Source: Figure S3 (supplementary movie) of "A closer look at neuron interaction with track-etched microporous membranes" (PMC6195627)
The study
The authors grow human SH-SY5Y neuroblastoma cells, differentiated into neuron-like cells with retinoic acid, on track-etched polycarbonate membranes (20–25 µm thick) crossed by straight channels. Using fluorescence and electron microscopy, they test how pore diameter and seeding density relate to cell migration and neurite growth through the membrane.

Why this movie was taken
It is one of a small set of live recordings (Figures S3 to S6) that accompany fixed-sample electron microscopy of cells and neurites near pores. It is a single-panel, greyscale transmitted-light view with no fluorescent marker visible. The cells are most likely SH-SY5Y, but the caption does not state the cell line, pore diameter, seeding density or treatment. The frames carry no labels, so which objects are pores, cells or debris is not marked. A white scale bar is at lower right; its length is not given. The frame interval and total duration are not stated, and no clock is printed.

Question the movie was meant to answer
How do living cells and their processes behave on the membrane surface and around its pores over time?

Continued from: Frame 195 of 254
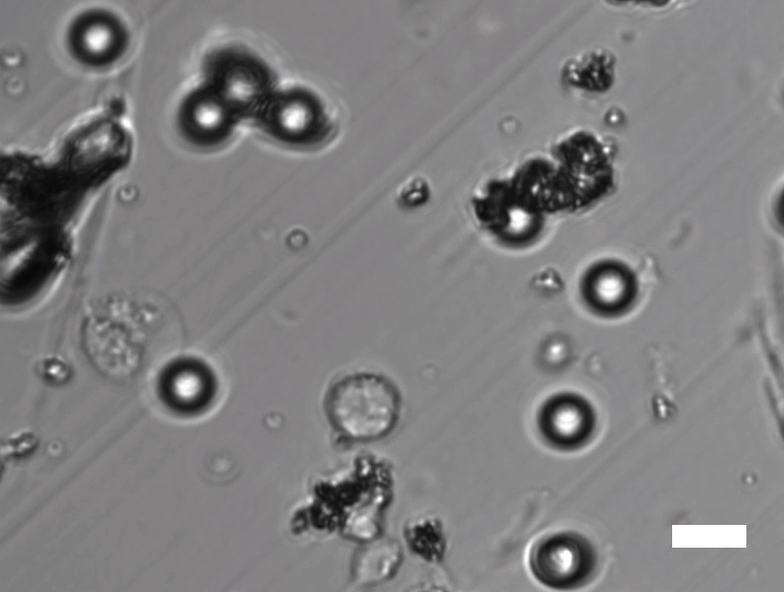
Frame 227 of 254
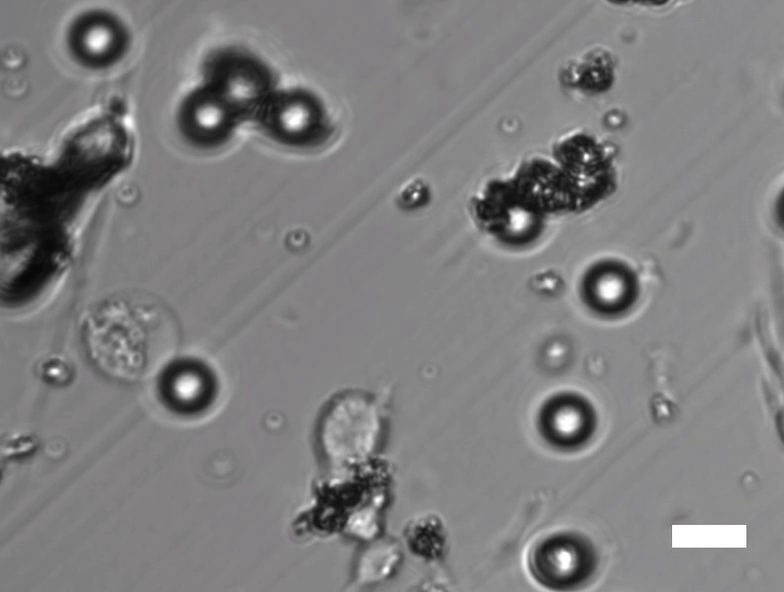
The surviving cell ends its rounded phase by gripping the debris and stretching onto it, so it still has working adhesion and contractility. It first backs off slightly, then creeps toward the debris, and late in the interval it abruptly lengthens into contact, with a thin spike trailing behind. A protrusion has probably attached and pulled the weakly held body along, and the spike is either a retraction fibre or a new process. Whether it has a firm hold or is about to respread is not yet clear. There is no division furrow, and no pore is involved.

The knob tracks along the margin and then appears as a dark speck over the body. That favours a particle carried by a rolling surface or cortical flow over a bleb, though uptake is possible.

The lysed cell remains a pale ghost whose granules barely change, which confirms its death. A living cell against the debris beside a lysed ghost closely matches frame 1, strengthening the case that frame 1 was recorded later.

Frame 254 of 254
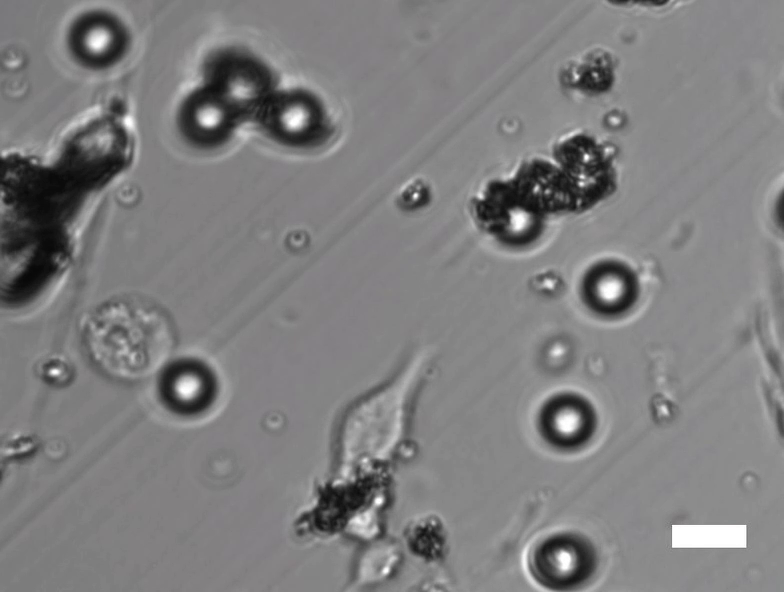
The surviving cell respreads and repolarises, using the debris as an anchor while it sends a process onto bare membrane. The spike of my last note disappears within a frame or two; a new thread then leaves the same tapering corner, lengthens away from the body and thickens at its base. That is active outgrowth and not an old retraction fibre being stretched. A second corner forms beside it, with an inward-curving edge between them, then quickly pulls in, leaving one tapered process and a spindle. Actin-driven protrusion and new adhesions probably favoured one front, with cytoplasm filling it; whether it would become a neurite or another migratory probe is unresolved. The particle reappears as a bead on the flank, arguing against uptake.

In the lysed cell, granular remains gradually spread toward the pore within the pale outline, probably as the dead cytoskeleton loosens.

This spindle and ghost closely match frame 1, strongly supporting its late origin. In this movie the cell touched and left pores, with no visible entry.

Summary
Adherent cells move by pushing out actin-rich protrusions, anchoring them to the surface and contracting to release the rear. No marker was imaged, so that machinery is inferred. No clock is printed, so times are frame numbers. One polygonal cell, probably SH-SY5Y, crawled to a pore cluster by frame 18 and spread along its rim. It extended a thin process with a swollen tip by frame 37, then withdrew the process and left by frame 44. Competing protrusions repeatedly changed its heading, and by frame 79 it was a wedge with a broad front. It rounded up by frame 101 and crept toward debris while still round. It gripped the debris by frame 227 and respread as a spindle by frame 254. A second cell, unspread beside a lone pore, blebbed violently around frame 131, partly regained its outline by frame 163, and was a pale, lysed ghost by frame 195. A dark mass at the field's edge, called an aggregate in the notes, combines moving granular material with a fixed tip and lobe that may be tilted channels. Frame 1 closely matches the last frames, so it was almost certainly recorded late; the sequence starts at frame 2.

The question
The movie answers it partly. Living cells move and reshape on the membrane, and contact with a pore can be temporary. One cell reached the cluster (frame 18), spread along its rims (frames 26–37) and left (frame 44). A faint strand trailed from its last corner past the outer edge of one pore, but none was seen to enter. Its earlier processes were short-lived; the final one was still growing at the end, and no lasting neurite was shown. A bleb touching the lone pore (frame 131) also withdrew. No body or process visibly entered a channel, but the dark rims could hide fine probes and a single focal plane shows nothing of the depth. In the companion Figure S6, a cell that overlapped a dark, probable pore likewise moved off it, its rear corner leaving last. One migrating cell cannot show whether pores attract, repel or merely border its path. Pore identity, diameter and seeding density remain unconfirmed.

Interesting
First, the rounded cell kept moving (frames 101–227) and later respread. This could be a reversible switch to weakly adhesive migration; the movement is clear and far exceeds the drift of fixed objects, but the mechanism is not known. Imaging actin and paxillin while inhibiting ROCK or myosin would test it, with cell-free particles as a control for drift.

Second, the dying cell gained a smoother outline between blebbing and lysis (frames 131–195). Resealed cortex or gradual swelling before secondary necrosis would explain this. Lysis is very likely; prior apoptosis is only moderately so. A live caspase-3/7 reporter with annexin V and propidium iodide would separate apoptosis from primary necrosis, and caspase inhibition should then block the first step.

Third, the long process advanced in two steps and then collapsed (frames 26–44): a fine branch lengthened first, and a swelling then ran along it to its end. It could be an immature neurite that failed to stabilise, or a migratory probe with cytoplasm flowing along a thin fibre; the order favours the second, but does not prove it. Labelling microtubules and actin, with and without retinoic acid, would show whether microtubules enter it and whether differentiation prolongs its life.

